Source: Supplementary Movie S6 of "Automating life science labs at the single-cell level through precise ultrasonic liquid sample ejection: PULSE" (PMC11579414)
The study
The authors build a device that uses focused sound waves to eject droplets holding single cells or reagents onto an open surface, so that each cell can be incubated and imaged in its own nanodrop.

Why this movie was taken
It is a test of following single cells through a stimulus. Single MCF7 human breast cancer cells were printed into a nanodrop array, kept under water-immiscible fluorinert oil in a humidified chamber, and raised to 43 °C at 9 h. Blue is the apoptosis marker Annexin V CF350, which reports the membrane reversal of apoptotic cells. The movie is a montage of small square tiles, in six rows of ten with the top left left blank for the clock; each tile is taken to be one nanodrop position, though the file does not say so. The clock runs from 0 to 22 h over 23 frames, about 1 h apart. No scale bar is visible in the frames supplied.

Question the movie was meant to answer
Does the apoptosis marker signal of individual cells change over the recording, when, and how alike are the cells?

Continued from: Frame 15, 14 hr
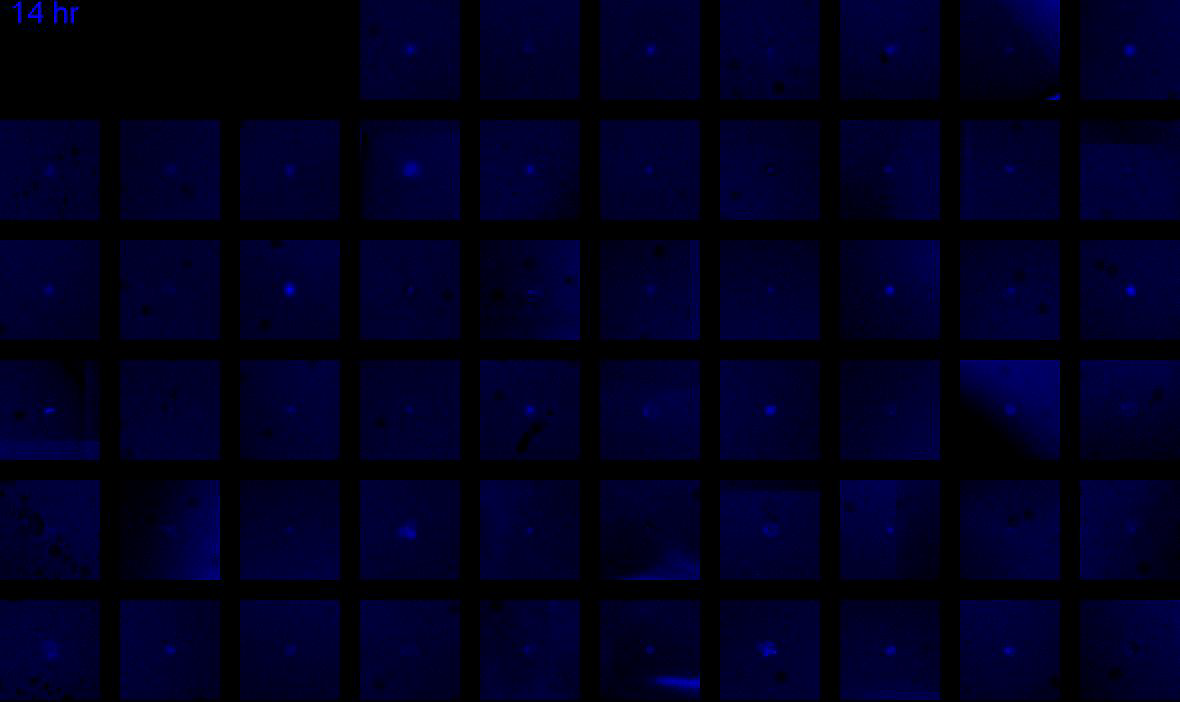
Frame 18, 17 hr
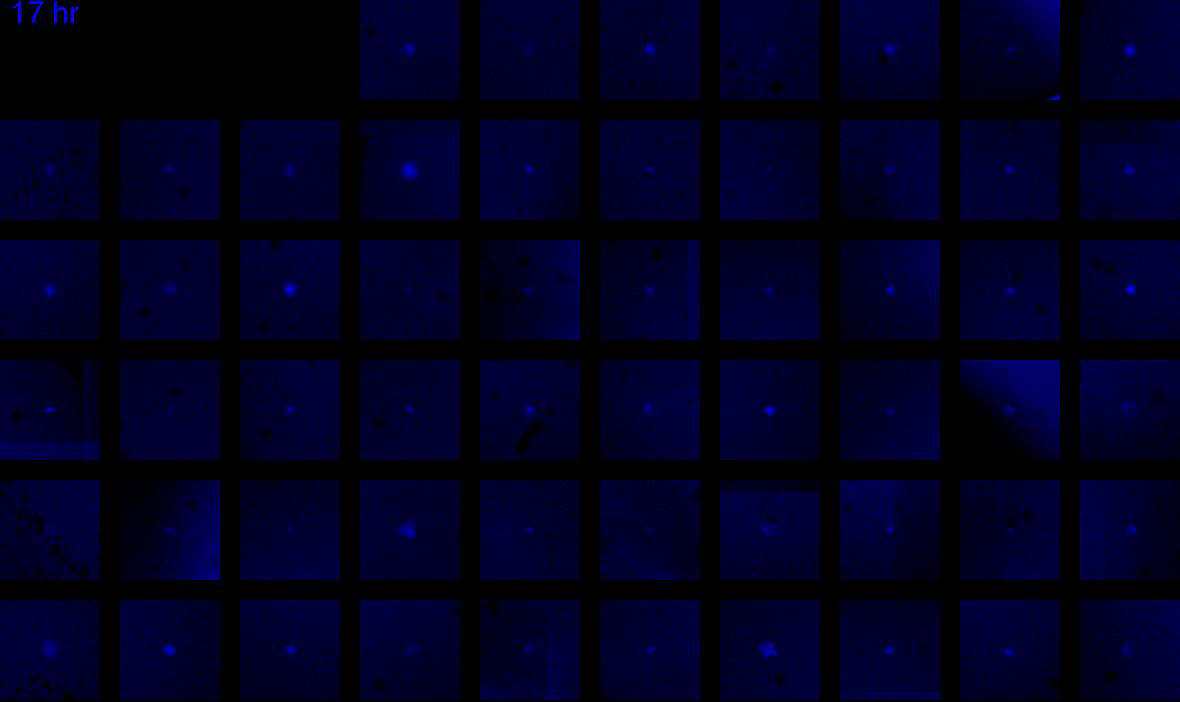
Phosphatidylserine exposure probably keeps spreading six to eight hours into heating, now as a mix of strong late onsets and weak gains. The last cell of the second row, a dark ring until 13 h, becomes a bright compact spot between 14 and 17 h, and the last cell of the last row begins to glow where it had been dark. The second cell of the last row doubles its signal, and its third, its first and the first cell of the third row climb steadily. The sixth cell of the third row and the fourth of the fourth gain only modestly. About nine in ten cells now stand clearly above the haze.

Earlier responders mostly keep their Annexin V. The fourth cell of the second row becomes brighter and more compact, while the fourth of the fifth row and seventh of the last row stay irregular, possibly from blebbing or fragmentation, though detail is too coarse to tell.

Even the second cell of the fourth row develops a faint, elongated signal from 16 h, so it is late and weak rather than unresponsive; damage, tolerance or marker access probably differs between cells. The streak crossing the sixth tile of the fifth row leaves no comparable signal on its cell.

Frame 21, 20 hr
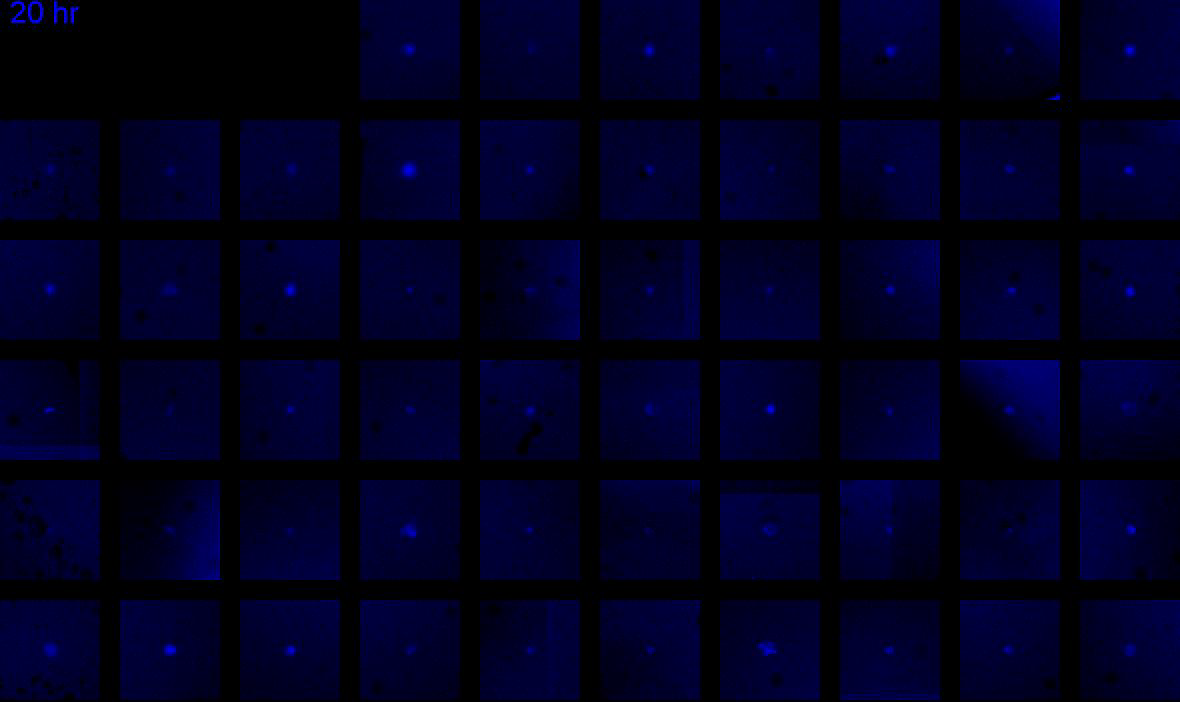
Most cells approach a plateau nine to eleven hours into heating: few new ones begin exposing phosphatidylserine, and those already labelled mostly keep their Annexin V. Lasting binding fits apoptotic exposure, in which caspases switch the scramblase on and the flippases off, making it irreversible (PMC12592367), though ruptured cells would also stay labelled. About a quarter of the cells are still clearly gaining. The last cell of the fifth row makes most of its gain between 19 and 20 h, and the second, third and last cells of the last row keep climbing. The fourth cell of the third row, barely visible at 17 h, shows a small compact spot at 19 and 20 h.

The seventh cell of the last row and fourth of the fifth row stay lobed, which still suits blebbing or fragmentation, or secondary rupture. The second cell of the fourth row keeps its weak, elongated signal with only a slight gain, so cells still differ in strength as well as timing. The streak over the fifth tile of the last row is transient and leaves no lasting gain on its cell.

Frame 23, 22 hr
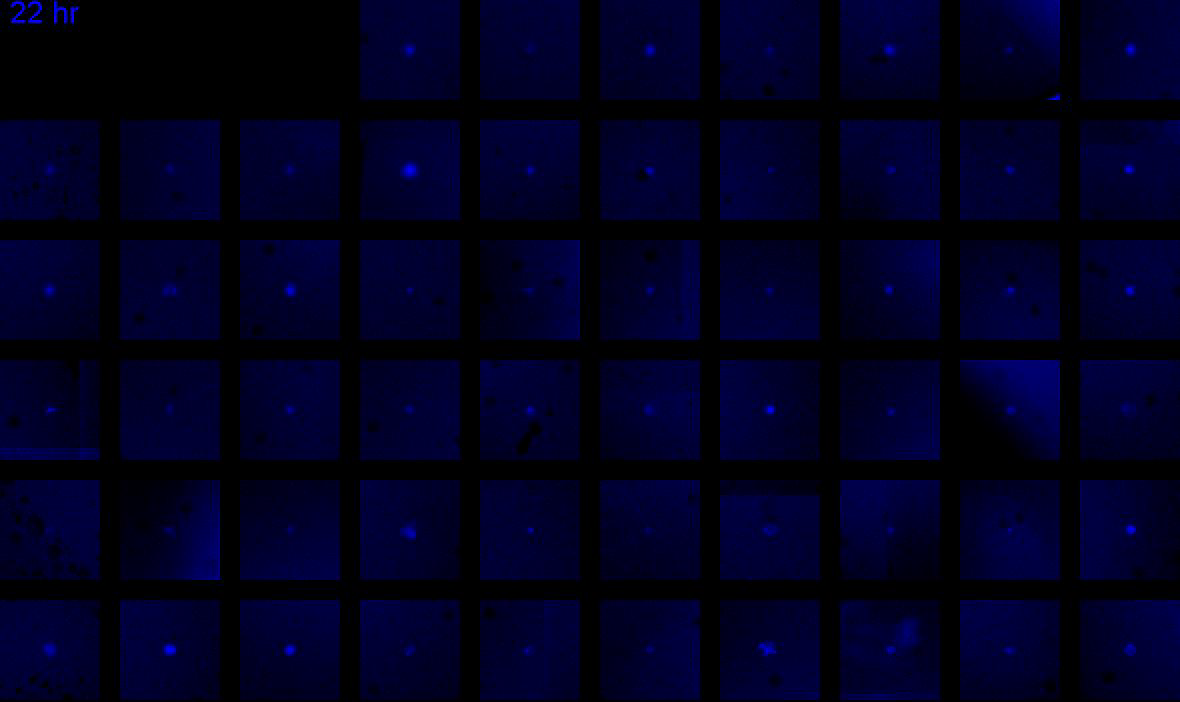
The population stays near its plateau twelve to thirteen hours into heating, with most cells keeping the Annexin V they had and no new wave of lipid exposure. The fourth cell of the second row and the second of the last remain the most strongly labelled and still edge upward. The last cell of the fifth row is the clearest gain, brightening further by 22 h, with the third of the last row also rising. The seventh of the last row is still lobed, but fragmentation and rupture remain indistinguishable.

The second cell of the fourth row becomes more compact and slightly brighter at 22 h, confirming the weak exposure seen since 16 h. The third of the fifth row also stays weak but steady. The first tile of the fifth row has only a faint glow hemmed in by debris, so that cell cannot be judged. The glow in the eighth tile of the last row shifts beside its cell, so it is not membrane-bound marker; the cell keeps its own spot.

Over the recording, signal rises at virtually every cell position, mainly after the heat step, but onset varies by many hours and final strength about sevenfold. Heat is the probable driver, unproven without unheated cells.

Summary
Each MCF7 cell should sit in its own nanodrop, so its fate depends on its internal state and a tiny private medium. Healthy cells use flippases to keep phosphatidylserine on the inner leaflet; dying cells expose it and bind Annexin V. MCF7 lacks functional caspase-3, so other effectors, such as caspase-7, probably drive this step. From 0 to 5 h nearly all cells excluded the marker, apart from one slow riser and one weaker candidate. From 6 to 8 h a small group brightened, reaching 11 of 57 cells before the step to 43 °C. At 9 h most cells shifted in appearance together, probably an optical change. Clearly labelled cells then rose from 16 at 10 h to 42 at 14 h and 51 at 17 h, a delay compatible with heat damage outlasting chaperone protection and then engaging the death machinery. From 17 to 22 h most cells approached a plateau, while some, such as the last cell of the fifth row, kept rising. Annexin V also labels ruptured cells, and microwave heating at 44 °C raised necrosis in breast cancer cell lines including MCF7 (PMC7281749), so apoptosis is probable rather than proven.

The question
Yes, Annexin V signal rises at virtually every cell position. It is nearly absent to 5 h, patchy at 8 to 10 h, widespread by 14 h and close to its plateau by 22 h. The typical cell passes half its final rise near 12 h. The cells share a direction but not a schedule or strength: the third cell of the third row makes most of its rise within an hour or two, most take several hours, the last of the fifth row rises late, and the second of the fourth row begins only about 16 h and stays weak. Final signals differ about sevenfold, with the very brightest near the display's ceiling. The movie answers timing and variability fairly clearly, but cause only partly: it has no unheated cells or rupture marker, and the shift at 9 h makes weak onsets uncertain. Compare 5, 8, 14 and 22 h.

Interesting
First, about a fifth of the cells gained signal before heating. The first of the fourth row rose slowly from 1 h, and the fourth and seventh of the fifth row lit up at 7 h. Printing or confinement may have injured them, and these cells end no brighter than the others. I am fairly sure of the timing, unsure of the cause; unheated printed cells and pipetted controls would test it.

Second, a few responders later dim modestly: the sixth cell of the last row loses roughly a third of its signal between 11 and 22 h, though it stays labelled. Membrane shedding, reversible exposure, bleaching or focus loss could explain it. Confidence is low; focus stacks, a membrane dye and fresh Annexin V would separate these.

Third, signal shape differs: the seventh cell of the last row stays lobed, while the fourth of the second row and the fourth of the fifth change from broad to more compact. Fragmentation, shrinkage or two adjoining cells are possible. I am fairly sure of the shapes, not their meaning; higher-magnification brightfield, a nuclear dye and propidium iodide would help.

